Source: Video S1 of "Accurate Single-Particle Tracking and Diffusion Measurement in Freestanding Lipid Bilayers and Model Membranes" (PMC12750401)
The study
The authors paint flat, cell-free lipid membranes (DPhPC) over 150 µm microwells of a microelectrode chip, add trace amounts of a fluorescent lipid (Cy5-DSPE), and follow single molecules by widefield microscopy. They use confocal fluorescence correlation spectroscopy to calibrate the tracking, and also simulate 2D Brownian motion under matching optical conditions.

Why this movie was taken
It places experimental and simulated single-molecule data side by side, with tracking overlays. Two panels, labelled A and B in later frames; one should be simulated and one experimental, but which is which is not stated in the text available. Greyscale spots are single fluorescent lipids, real or simulated. Magenta circles presumably mark detected spots; coloured lines are linked trajectories. Illuminated area about 37 µm across. Experimental camera: 40 ms exposure, 42 ms interval (24 frames/s), 336 nm per pixel; no clock is printed and playback speed is not stated. Scale bar 5 µm.

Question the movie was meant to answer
How do single fluorescent lipids appear and move in the membrane plane, and how do simulated and experimental recordings compare?

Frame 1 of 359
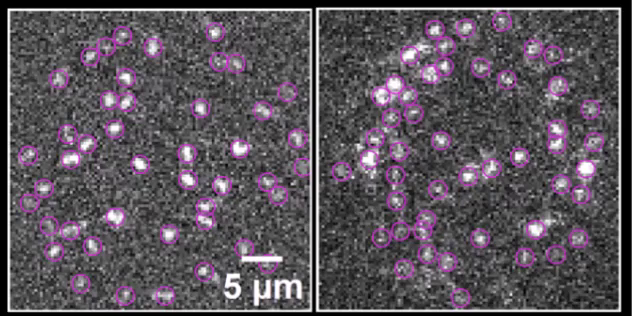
The system is a cell-free DPhPC bilayer, two lipid leaflets spanning a microwell with water on both sides and no solid support dragging on them. The branched phytanoyl chains are known to keep DPhPC membranes fluid, so each lipid is buffeted by its neighbours and wanders randomly in the plane. Cy5-DSPE, anchored by its own two acyl chains, reports that motion. In comparable freestanding membranes lipids diffuse at roughly 10 µm²/s, which would mean more than a micrometre of travel per 42 ms frame. The experiment asks whether linked positions recover this mobility, and whether simulated Brownian walkers behave alike.

Here the labelled lipids are dilute: about 45 marked spots per panel, or a few per 100 µm² among what must be millions of unlabelled lipids per µm². Most stand apart, though some neighbours nearly touch, where identities could be confused. No tracks exist yet, so this frame shows positions, not movement.

The left panel's compact spots on uniform noise suggest the simulation; the right panel's patchier background and hazy, unmarked smears probably reflect real molecules moving during exposure or out of focus. Unequal spot brightness could come from uneven illumination, motion or overlap, so it need not mean lipid clustering.

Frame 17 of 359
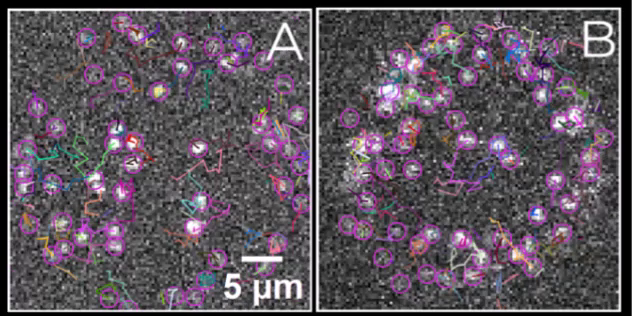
The labelled lipids diffuse as independent walkers: most tracks bend and double back, and neighbours head in unrelated directions, so there is no sign of the membrane flowing as a sheet. Near the centre of B, one lipid drifts sideways and then climbs, covering about 5 µm net. Both panels repeat an image about every sixth movie frame, so these 17 frames hold 14 distinct exposures and this path took roughly eight of them (~0.3 s). At 42 ms each, 10 µm²/s predicts a root-mean-square displacement near 3.7 µm, so the path fits, though one path cannot give a coefficient. Other tracks stay tightly knotted; chance alone produces such variety, so this is not evidence for trapping.

Several tracks have lost their spots while new spots appear. The lipids may have bleached, left the lit area or lost their link among neighbours, so short tracks need not mean slow molecules.

B's detections stay within a rounded zone with a sparse middle, supporting its reading as the experiment. Possibly lipids bleach centrally while fresh ones diffuse in from the rim, but uneven illumination could contribute. A moves similarly but reaches the panel edges.

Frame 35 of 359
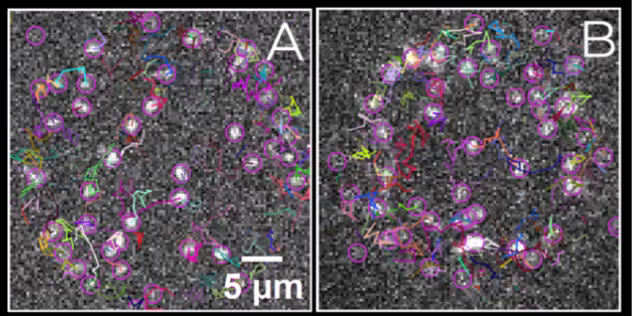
The labelled lipids keep exploring the membrane independently, and some now cross the sparse middle of B, so nothing there bars their movement. One enters from the right-hand rim, covers about 5 µm inward within roughly nine frames, then lingers where it arrived. Its fast and slow phases need no binding or barrier, because random steps sometimes line up and sometimes cancel. This fits possible refilling from the rim, though one molecule cannot show net exchange.

Nearby, two lipids sit side by side until one spot vanishes. The survivor then carries a straight link of about 5 µm. At ~10 µm²/s a typical 42 ms step is near 1.3 µm, so the linker has probably joined two molecules into one track. Such swaps would inflate apparent diffusion.

A's walkers look similarly erratic, and its middle is often thinly populated too, so B's sparse centre is weaker evidence for experiment than I suggested.

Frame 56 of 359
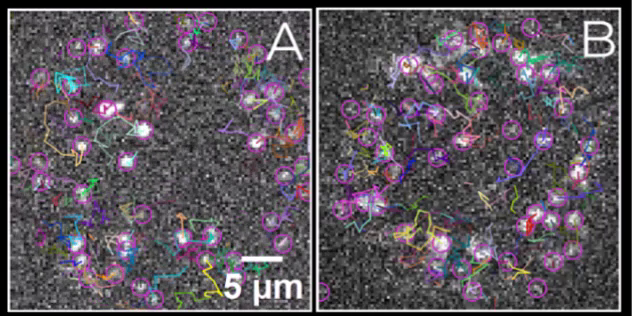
The labelled lipids are now probably entering B's interior by diffusion and going dark there, as expected if bleaching competes with resupply. The lipid that had lingered near the centre is bright in one exposure and absent in the next, several micrometres inside the rim, and its nearest neighbour, about 4.5 µm away, is still accounted for. That favours one-step Cy5 bleaching over exit, though a dark blink or missed detection is possible. Another lipid moves inward from the right, covering about 7 µm net in seven exposures (~0.3 s). At ~10 µm²/s the root-mean-square displacement over that time is near 3.4 µm, so this is a lucky run but plausible among dozens of walkers. Its track then stops too. The dim spot left about 2 µm away was already present beside the bright walker one exposure earlier, so it is probably a different molecule, and the walker itself probably bleached or blinked.

A's right-centre also empties while bright lipids persist elsewhere, so both panels may share this depletion, and it cannot tell simulation from experiment. Tracks cut short this way limit how precisely each lipid's mobility is known.

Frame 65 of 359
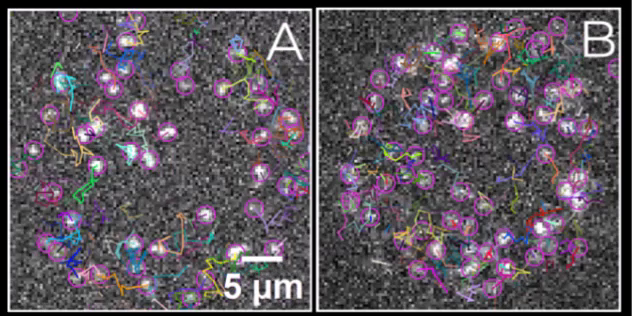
The labelled lipids meet and part without sticking, as expected for trace Cy5-DSPE in fluid DPhPC. In A, about four bright lipids converge near the left-centre to within roughly 4 µm, then spread to about 6 µm, so chance encounters explain the crowd better than clustering.

In B, a lipid right of centre hovers in a small knot, then steps inward, moving about 4 µm overall. These nine frames hold seven new exposures (~0.3 s), where 10 µm²/s predicts a root-mean-square displacement near 3.4 µm. This lipid sits at the outer end of the inward path that had just stopped, but that path's walker was about 7 µm away one exposure earlier. A single 42 ms step rarely exceeds 3 µm at this mobility, so this is almost certainly another molecule, not the walker turning back.

The dim lipid beside that path briefly gains its own track, then vanishes, by bleaching or a missed detection. B's marked spots rise from roughly 47 to the mid-50s, within chance fluctuation, so net resupply remains unproven.

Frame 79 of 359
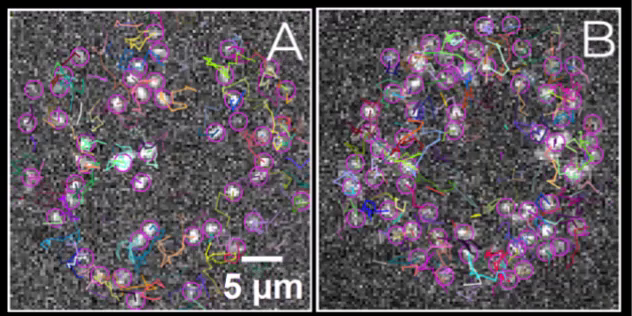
The membrane's centre in B briefly holds fewer visible lipids, probably because Cy5 bleaches there before others diffuse in. One lipid just below centre hovers within about 3 µm, then is gone by this frame with no clear successor nearby. A neighbour that had closed to within about 2 µm of it loses its track earlier. This leaves a spot-free patch roughly 10 µm across, inside a well-populated rim.

At ~10 µm²/s, these 12 exposures (about 0.5 s) allow a root-mean-square displacement near 4.5 µm, so rim lipids could begin refilling the patch but need not reach its middle. A chance gap, blinking or missed detections could still contribute.

In A, lipids near the centre look brightest and their signal above background falls by about half toward the panel edge, suggesting (modelled or real) illumination that peaks centrally, where bleaching would be fastest. B's lipids are nearly even in brightness until the outermost rim, so its light seems flatter and bounded. Three lipids remain crowded left of A's centre, their spacings still changing. Two-dimensional walkers often re-meet, so this needs no binding.

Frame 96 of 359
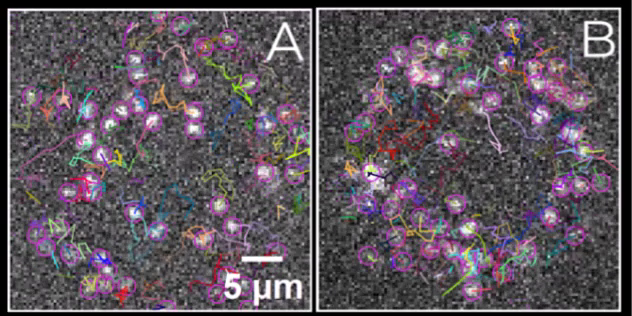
Diffusion is now carrying labelled lipids into the sparse middle of B, and out again. At the patch's upper left one lipid steps about 3 µm inward before its track ends. At the right margin two bright lipids overlap into one intense spot, then separate; one of them steps about 2 µm into the patch, hovers, then wanders roughly 5 µm back toward the top. Their brief overlap is a chance encounter that resolves within one exposure, so it needs no binding. Another lipid enters from the lower left, covers about 5 µm and stays near the patch's left margin. At ~10 µm²/s, these 14 exposures (about 0.6 s) give a root-mean-square displacement near 4.9 µm, so such excursions need no flow.

Neither visitor clearly goes dark inside. Yet most of the gap remains empty, so bleaching is still a plausible cause.

In A, the crowd left of centre first closes up, then disperses, which argues against lasting association.

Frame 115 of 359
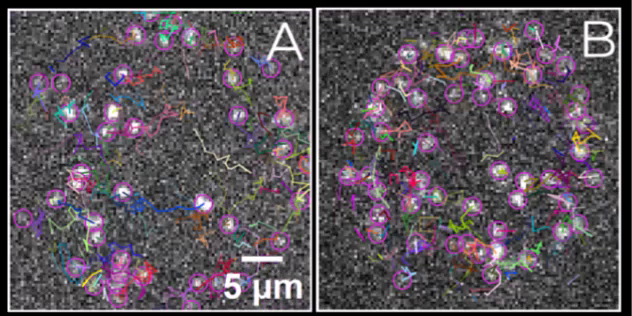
Diffusion is now repopulating the lower right of B's sparse middle, as fresh labelled lipids step in from the surrounding zone. One moves about 4 µm inward from the right, and by this frame three or four sit where almost none did. Further in, two lipids come within about 2 µm of each other, then only one remains and one track ends. The other may have bleached, blinked or been missed, and their identities may have been confused. Over these 15 exposures (about 0.6 s), 10 µm²/s gives a root-mean-square displacement near 5 µm, so neither directed flow nor attraction is needed.

In A, a lipid leaves the middle, travelling about 8 µm toward the right before its track stops near the populated edge. Such departures can thin the centre for a moment, but random walks carry lipids in as readily as out, so departure alone could not keep it sparse; that would need loss such as bleaching.

Another of A's tracks hovers, then runs rightward to about 8 µm net, ending where a neighbour's track has just stopped. This could be a rare lucky run, but a swapped identity would falsely inflate mobility.

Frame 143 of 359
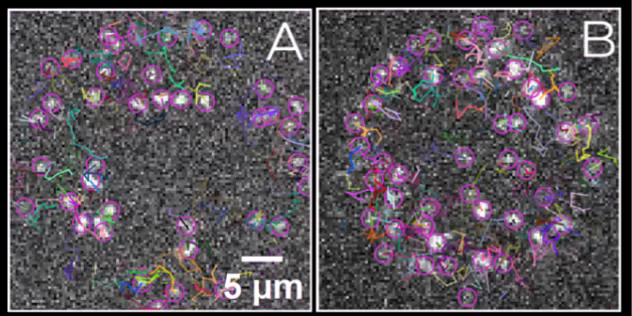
Labelled lipids are visiting B's sparse middle without filling it steadily, so the repopulation I described was temporary. One lipid climbs about 7 µm inward, ending close to another that hovers in a small knot. Soon both are gone, leaving tracks that stop several micrometres from the rim. Bleaching is the likeliest cause, perhaps with crowding confusing the linker, and blinking could contribute.

The middle then stays nearly empty until several lipids, some dim, appear across it late in the interval. That takes about four exposures (~0.17 s), for which 10 µm²/s predicts a root-mean-square displacement near 2.6 µm. Those nearest the margin could have diffused in. Others lie 4–6 µm from any earlier spot and carry little or no track, so lucky steps, missed links or Cy5 recovering from a dark state may be involved.

A's middle meanwhile empties to a gap roughly 15–20 µm across as lipids gather around it. Both panels thus share a fluctuating depletion, consistent with bleaching competing with diffusive resupply (modelled or real).

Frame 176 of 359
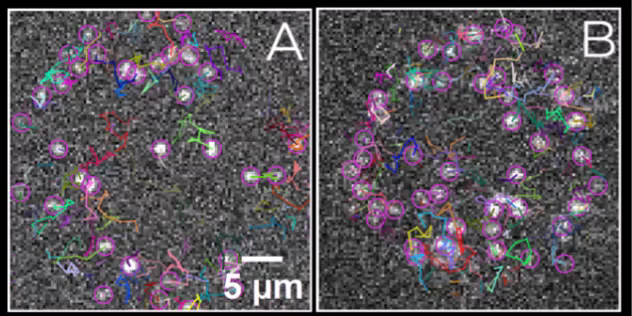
Individual lipids are now partly refilling both sparse middles by diffusion. In A, a bright lipid steps down from the upper edge of the gap, then hovers and doubles back on one tangled track, ending only about 4 µm further in. Two others approach each other near the gap's centre, one arriving from the upper left and one from below, until they are about 2.4 µm apart. The next exposure shows one intense spot midway between them, then a single lipid of ordinary brightness that wanders about 5 µm upward. They probably overlapped by chance and one then went dark, most likely by bleaching (real or modelled); binding would have left a spot of lasting double brightness. These 27 exposures (about 1.1 s) give a root-mean-square displacement near 6.7 µm, so these are ordinary walks.

In B, one lipid crosses about 5 µm of the upper middle, then vanishes, by bleaching, blinking or a lost link. Another track seems to jump about 4 µm inward where three lipids lie in a row, so identities may have swapped. Below centre, lipids crowd together and then partly thin out, giving no sign of binding, while the upper left stays nearly empty.

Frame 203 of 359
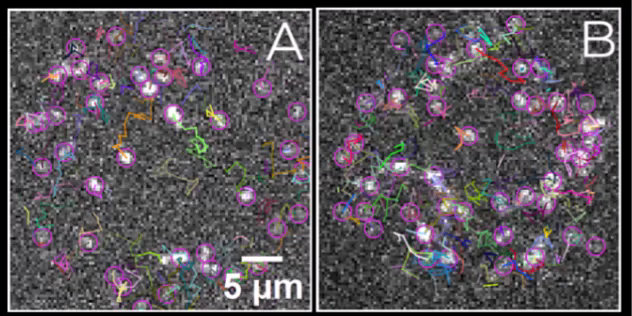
Individual lipids keep diffusing into both sparse middles, but some go dark there, so supply and loss still compete. In A, one bright lipid wanders about 8 µm down from the upper group into the gap. Another hovers in a tight tangle, then late in the interval moves several micrometres up and left. These 22 exposures (about 0.9 s) give a root-mean-square displacement near 6 µm, so both fit one random walk with no trap released.

A third bright lipid drifts through A's centre, then is absent in the very next exposure; only a dim spot is marked about 2 µm away, once. Bleaching, real or modelled, is the likeliest cause of this one-step loss, though a missed detection is possible.

In B, a lipid loops inward from the upper right until its track stops. In the next exposure a bright spot appears more than 4 µm further in. At ~10 µm²/s so long a single step is very unlikely, so this may be a different molecule, arriving unseen or recovering from a dark state, and the first may have bleached. Lipids also crowd B's right rim, plausibly by chance.

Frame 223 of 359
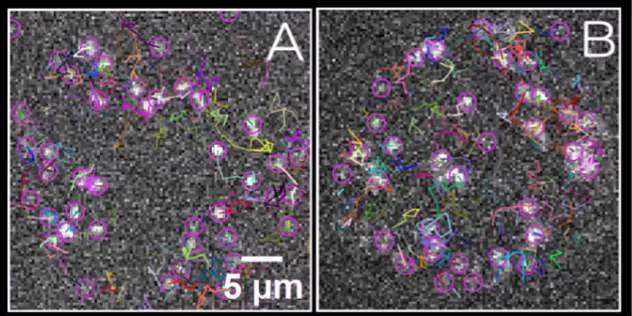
Bleaching and lateral diffusion probably still compete in both sparse middles, but the balance differs between panels. In A, the bright lipid I described entering the gap from the upper group disappears within three movie frames, with no convincing successor nearby. A second hovers inside the gap's upper edge, then also goes dark. Bleaching, real or modelled, is the likeliest cause, though blinking is possible; the gap remains about 15–20 µm across.

In B, lipids instead cluster temporarily left of centre. One climbs in by about 6 µm and ends close to a neighbour. These ~16 exposures (about 0.7 s) predict a root-mean-square displacement near 5 µm at 10 µm²/s, so this needs no attraction. Another moves several micrometres upward on the right and vanishes.

Beside the climber, two lipids become one, and a track jumps about 3.5 µm to where the other sat. That may be a genuine step, but it could equally be one molecule's loss handing its identity to a survivor, inflating apparent mobility.

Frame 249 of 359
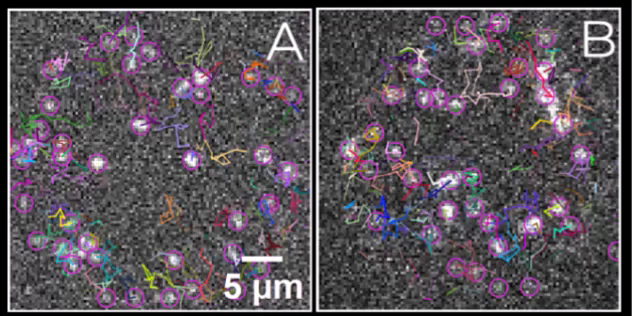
Lateral diffusion keeps sending labelled lipids into both sparse middles, and some go dark once inside, so supply and loss still compete. In A, one bright lipid walks about 7 µm down into the gap, while another hovers near its lower centre, then is gone within about three exposures with no close successor. In B, a bright lipid right of centre disappears similarly. Bleaching, real or modelled, is likeliest, though blinking or missed detections are possible.

Meanwhile one lipid loops across B's upper middle, ending about 5.5 µm from its start. These ~21 exposures (about 0.9 s) predict a root-mean-square displacement near 6 µm at 10 µm²/s. A tangled track nearer the centre ends less than 2 µm from its start, but it jumps to where another lipid had just been, so swapped identities may make its molecule look confined.

At B's upper right, lipids line up into a bright streak, part of it unmarked. Overlap or motion blur may hide molecules there, so this need not mean clustering.

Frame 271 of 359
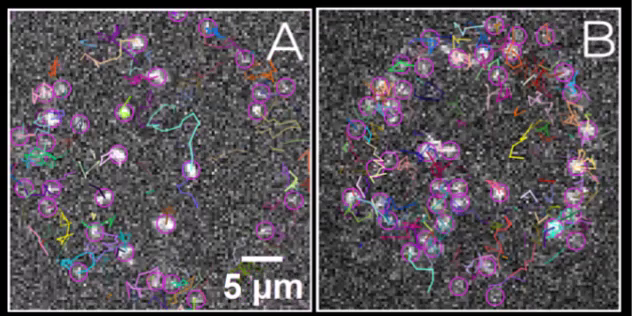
Lateral diffusion is now spreading several bright lipids through A's formerly empty middle. One enters from upper left, loops, then travels several micrometres down into the gap, about 7 µm net. Over its roughly 13 exposures (~0.5 s), 10 µm²/s predicts a root-mean-square displacement near 4.7 µm, so the walk is plausible. Its last long, straight stretch is built from three ordinary steps of about 2 µm that chance to line up, with no other bright lipid close enough to have been joined. Another track stops near A's lower centre, but a bright spot appears about 3 µm away, probably the same lipid under a new identity rather than a bleached one.

In B, one lipid steps about 5 µm inward from the right, then is gone in the next exposure. The lipids below it were already visible beforehand and account for the spots seen there afterwards, so bleaching or a dark blink is likelier than a lost link. B's right-centre then empties while lipids gather left of and below centre, four lying only about 2–3 µm apart.

The bright streak at B's upper right has broken up, favouring chance overlap over lasting clustering.

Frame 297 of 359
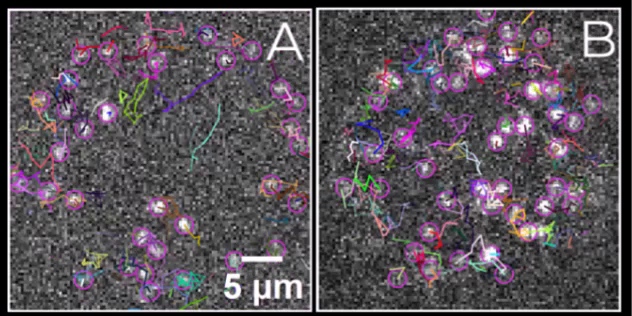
Lateral diffusion is now carrying lipids out of A's middle while others enter B's. In A, the lipid that had descended into the gap turns and climbs about 9 µm up and right before its track stops; a spot about 2 µm beyond may be the same molecule. Another first hovers, then runs roughly 9 µm the same way. Yet a third doubles back nearby and a fourth hovers in the lower centre, so these are probably lucky walks, not sheet flow. A bright lipid left of centre also goes dark within about three exposures, by bleaching (real or modelled), blinking or a missed detection. The gap reopens, so last note's spread was temporary.

In B, one lipid steps about 3 µm inward from the right, lingers, then probably climbs beside two others, partly refilling the emptied right-centre. These ~21 exposures (about 0.9 s) predict a root-mean-square displacement near 6 µm at 10 µm²/s. Below centre, a tangled track sits among close neighbours, where swapped identities could mimic confinement.

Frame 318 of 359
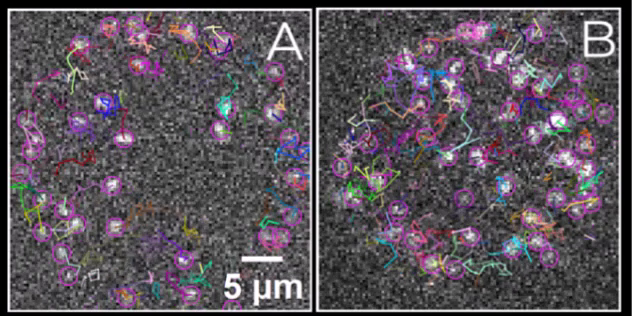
Lateral diffusion is now scattering the lipids that had gathered below and right of B's centre, so the refilling I described was temporary. Four lie within about 3 µm of one another, then two, and by this frame only one well-marked lipid and a dim one remain in that area. Departure, bleaching and missed detections could all contribute. A bright, partly unmarked patch forms at B's right rim and soon breaks up, again favouring chance overlap over binding.

In A, one lipid wanders about 6 µm left and down, widening the gap's lower part; these ~17 exposures (about 0.7 s) predict a root-mean-square displacement near 5.3 µm at 10 µm²/s. Meanwhile two bright lipids at the gap's upper margins hover within roughly 2 µm. Random steps can cancel like this, so neither need be trapped.

Left of B's centre, a track moves about 4 µm up to where another lipid had just been, while that lipid's track ends. Swapped identity is likely and would distort apparent mobility.

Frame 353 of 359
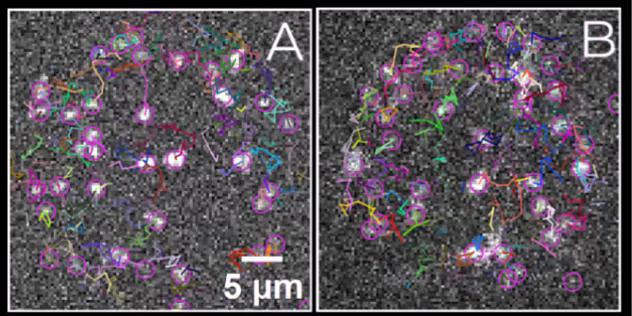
Lateral diffusion is now carrying bright lipids into A's gap, reversing the widening I described. One walks rightward from left of centre, reaching about 8–9 µm from its start, then curls back about 3 µm. A second follows it in and ends less than 4 µm away, but both double back, so neither flow nor attraction is needed. At 10 µm²/s, these 29 exposures (about 1.2 s) predict a root-mean-square displacement near 7 µm. A third lipid drops from the upper group, covering about 5.5 µm over the last five exposures, where about 3 µm is expected. Each of its steps is under 2 µm and no other lipid lies beside its path, so this is a lucky run of ordinary steps, not a fast molecule or a mistaken link.

In B, a lipid loops up from the lower right, then runs into the sparse middle. Left of centre, another hovers, then is gone from one exposure to the next, by bleaching, blinking or a missed detection. Lipids crowd at B's lower rim into a bright, partly unmarked patch, where overlap probably hides individuals, as in earlier patches that dispersed.

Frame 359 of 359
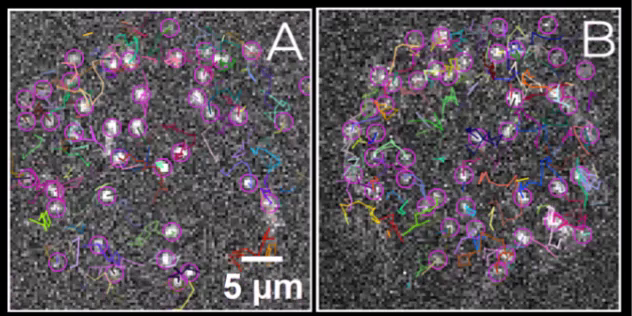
Lateral diffusion is now loosening crowds that chance had assembled. Over these five exposures (~0.2 s), 10 µm²/s predicts a root-mean-square displacement near 2.9 µm.

B's bright lower-rim patch quickly resolves into separate lipids that scatter, so this crowd also needs no binding. In A, one intense central spot splits in two, suggesting overlapping lipids rather than an unusually bright one. Another two step about 2–3 µm rightward into the gap, making a short chain of five that soon spreads. The lipid that made A's long drop turns round and climbs about 2.5 µm, as a random walker may, and no sheet flow is evident.

Near B's centre, one long track ends beside a bright lipid that gains a new track; this is probably a broken link rather than bleaching.

By the end both panels fit independent random walks, real or modelled. These frames do not prove which is simulated, and linking errors prevent overlays alone from giving a diffusion coefficient.

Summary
Lipids in a cell-free DPhPC bilayer are jostled by their neighbours and diffuse laterally. Trace Cy5-DSPE makes single wanderers visible. Both panels repeat an image about every five to six movie frames, so at 42 ms per exposure the movie spans about 12 s.

At frame 1 (0 s), dilute labelled lipids have positions but no tracks. By frame 65 (~2 s), their tracks bend, double back and head in unrelated directions, with no obvious sheet flow. Both middles stay sparser than their surroundings, with fluctuations: A's has a wide gap by frames 143–176 (~5–6 s), partly refilled around frame 271 (~9 s), reopened by 297 (~10 s) and again partly refilled by 359 (~12 s). B's middle also gains and loses lipids. Diffusion moves lipids both ways, while bleaching, real or modelled, probably removes some. Several bright lipids vanish there from one exposure to the next. Crowds form and disperse without evident binding. Some tracks end through failed linking, and others probably join different molecules.

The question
The movie answers largely, though not rigorously. Single lipids, real or simulated, appear as unequal, diffraction-blurred spots and move as independent, erratic walkers (frames 65, 176, 271, 359). Pooling distances between spots in successive exposures, without trusting the drawn links, gives mean squared displacements near 1.0 and 2.7 µm² (A) and 0.8 and 2.6 µm² (B) after one and two exposures. Model walkers at 10 µm²/s, blurred by the same exposure, give 1.1 and 2.9 µm². Both panels therefore fit roughly 8–10 µm²/s, close to the 12 µm²/s reported for lipids tracked in another freestanding bilayer (PMC5449052). Average drift is under 0.1 µm per exposure, small beside steps near 1 µm.

The panels differ in their surroundings. A's background is uniform and its lipids dim smoothly from centre to edge. B's lipids are evenly bright inside a rounded zone with a hazy rim, and fewer of its marked spots can be matched to the next exposure (about 40% against 65%), so its tracks break more often. A is probably simulated, but this is not proven. Unquantified bleaching and missed spots prevent a rigorous agreement test.

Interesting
First, both middles are persistently depleted. Density within 7 µm of the centre averages 1.7 per 100 µm² in A and 2.8 in B, against 3.1 and 5.6 in the ring 10–14 µm out, and is lower in 13 (A) and all 14 (B) of 14 successive ~0.8 s stretches, so chance is unlikely. A's central count falls from nearly four to about two over the first 4 s; B's holds near four to five. Bleaching outpacing diffusive resupply fits, since diffusion alone would even the density out; confidence is moderate. Record at several laser powers: bleaching predicts deeper depletion at higher power.

Second, crowds such as B's bright lower-rim patch (frame 353) dissolve within about 0.2 s (by 359). In A, two lipids merge into one intense spot at frame 164 and one then goes dark. This suggests chance overlap rather than Cy5-DSPE association; I am fairly confident, though brief binding could be missed. Compare pair correlations and encounter durations with simulations, or use two-colour lipids.

Third, lipids appear in B's sparse middle more than 4 µm from any unclaimed spot in the previous exposure (near frames 143 and 196), too far for a likely single step. Cy5 may have recovered from a dark state, but missed detections remain plausible; confidence is low. Test whether such appearances change with photoswitching conditions or a photostable dye.

